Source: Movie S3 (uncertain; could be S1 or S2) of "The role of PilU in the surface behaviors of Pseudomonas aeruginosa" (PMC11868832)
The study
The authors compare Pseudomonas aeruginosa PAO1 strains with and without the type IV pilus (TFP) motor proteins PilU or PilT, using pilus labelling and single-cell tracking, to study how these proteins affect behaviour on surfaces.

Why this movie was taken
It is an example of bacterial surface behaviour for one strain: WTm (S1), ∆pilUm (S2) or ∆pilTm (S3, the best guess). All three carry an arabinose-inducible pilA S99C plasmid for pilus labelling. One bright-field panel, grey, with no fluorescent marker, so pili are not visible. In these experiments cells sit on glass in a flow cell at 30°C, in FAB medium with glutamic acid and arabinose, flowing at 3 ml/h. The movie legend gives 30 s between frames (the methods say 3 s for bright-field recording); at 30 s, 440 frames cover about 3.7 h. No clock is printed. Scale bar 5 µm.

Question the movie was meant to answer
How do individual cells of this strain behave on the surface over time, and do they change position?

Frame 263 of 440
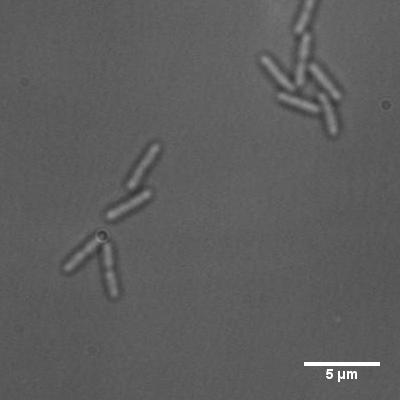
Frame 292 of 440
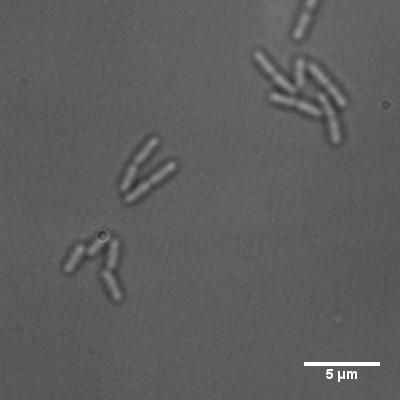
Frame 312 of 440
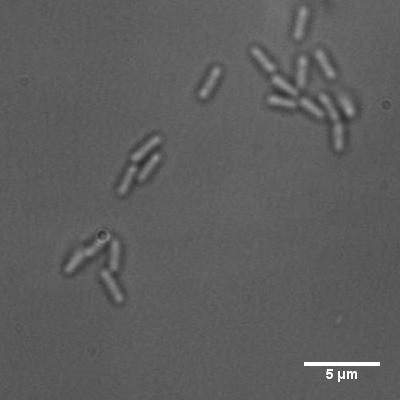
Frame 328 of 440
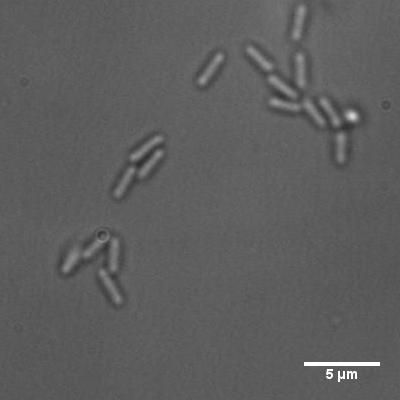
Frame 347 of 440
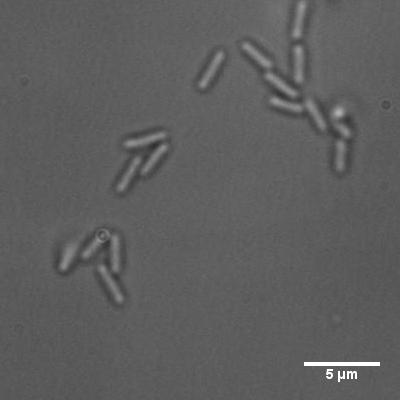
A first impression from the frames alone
A leading daughter appears to tow its joined sister, then runs on alone once the septum gives way. Frames: the constricted pair moves about 2 µm lengthwise as one unit. The sisters part at frames 303-304. The inner sister then stays put, while the outer one continues the same way for about 5 µm in fewer than ten frames, so it moves faster after losing its partner. Inference: the driving force probably acted on the leading daughter and the sister was a load, as expected if a pilus at the leading old pole pulls. Uniform flow drag would act on both sisters, although unequal adhesion could still hold one back. The run is partly lifted at frames 306-307, so flow or the flagellum may contribute. Division would then act as a motility release step.

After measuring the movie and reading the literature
Front daughter speeds off after twin lets go
In one dividing bacterium the two halves crept across glass while still joined; when they parted, the rear half stopped and the front half sped up about fivefold for a few minutes, as it would if it had been dragging its twin, though the pulling force itself was not seen.

What could not be tested comes first: pili are invisible here, and no flow-free or flagellar-mutant control exists. The cause of the run is therefore inference.

What is seen is one well-measured event. A dividing rod crept 2.8 µm over frames 286-303, both halves moving together at about 0.3 µm/min. When they parted at 303-304, the outer half moved at 1.4, 2.3, 1.8 and 1.1 µm/min and then slowed, covering 4.4 µm by frame 310. The inner half made one 0.36 µm step and stayed. That step is real against a 0.35 px jitter, but it is mostly sideways, with only 0.11-0.15 µm backward, so it is weak evidence of tension.

The strain guess probably needs changing. Long displacements are common in s005, rare here and absent in s008, in the order the paper gives for WTm, ∆pilUm and ∆pilTm. This is probably the pilU mutant, which still twitches.

Does it repeat? In s005, 33 separating pairs were detected, and 4 had moved at least 0.8 µm while joined. Two match clearly, at frames 65 and 238: the front daughter jumps ahead and the rear one stays. One is weak. One is contrary: the rear cell leaves instead, with a third cell interfering. In s008 none of 11 pairs moved beforehand, which fits a need for pilus retraction but gives release nothing to act on. In the main movie none of the 16 detected pairs moved that much; the detector misses the target, so these are lower bounds.

Other results limit the claim. One front daughter in this movie, at frame 310, ran 1.4 µm although its pair had hardly moved. A run after division therefore does not need towing. Rear-cell steps in the four s005 pairs were -0.09, -0.18, -0.21 and +0.11 µm, with a detection rule that favours backward steps.

Towing by a pilus-driven front daughter remains the best single reading, at about 55%. A flagellar or part-detached run is the main rival, since the runner was lifted at 306-307. Fixed-direction flow is unlikely because other runs head elsewhere.

The source does not report this in the text searched, the supplement text, or Figures 1-4. The nearest opened paper, PMC7042694, reports one daughter leaving after division; PMC4263163 reports pilus release bursts. What may be new is only the joined pair moving before the speed change, in three clear events. Labelled pili filmed fast through separation would decide it.

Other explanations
1. Flagellum-driven run or partial detachment of the outer daughter, timed with division but not by load (25%). For: part-lifted at 306-307; run without prior towing at frame 310; division-linked departure is known. Against: the pair was already moving the same way; the runner stays near the glass and settles about 5 µm away.
2. Flow drag with the inner sister held (8%). For: flow 3 ml/h on; local flow never measured. Against: other runs here head -79°, -94°, -148° against +65°, though the -79° one starts from a lifted cell.
3. Growth, bending or snapping at the septum (12% as main cause). For: the inner sister's step is mostly sideways; the rod was growing beside another dividing pair. Against: the rear pole travels forward; the run lasts at least 7 frames.
4. A pilus slingshot that happens at separation: compatible with the favoured view and not separable at 30 s.
5. Drift, splice, mislinking (<1%): checks.

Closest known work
Nearest: PMC7042694 (opened in passages): P. aeruginosa families on a surface, one daughter may detach after division while the other stays, with flagellum and pilus activity involved. Same: unequal sister fate tied to division. Left as new: the still-joined pair moving first, then a speed change when it parts.
PMC4263163 (opened in passages): crawling P. aeruginosa alternates slow pilus pulls with slingshots about 20x faster. Same: release bursts. Differs: no division event in the passages searched.
Search summaries only: PMC5385500, PMC11125545 (pilus motion models); PMC3861689, PMC6615863 (cell-to-cell c-di-GMP differences). Searches on pilus force and daughter separation gave no direct match.
PMC11868832 (source): same movies, not reported in what was read.

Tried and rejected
Drift: none. First division finder: 36, 9 and 8 events in s005, main, s008, but missed the target and placed one s005 split 14 frames too early; its figures are replaced by a check. Second finder: separating pairs 33, 16, 11; pre-moving at least 0.8 µm: 4, 0, 0. It finds s005 frame 65 but again misses the target, because splitting flickers before 303. Only the 14 most pre-moving pairs per movie were printed, so a full comparison of still and moving pairs was not made. By eye: 238 is a genuine pair with the front leaving; 281 is confounded by a third cell arriving; 377 is a cell leaving neighbours and was not counted; 362 and 422 show the front moving on after little prior movement and were not counted. Main frames 40-62 and 410-440: separations without clear towing.

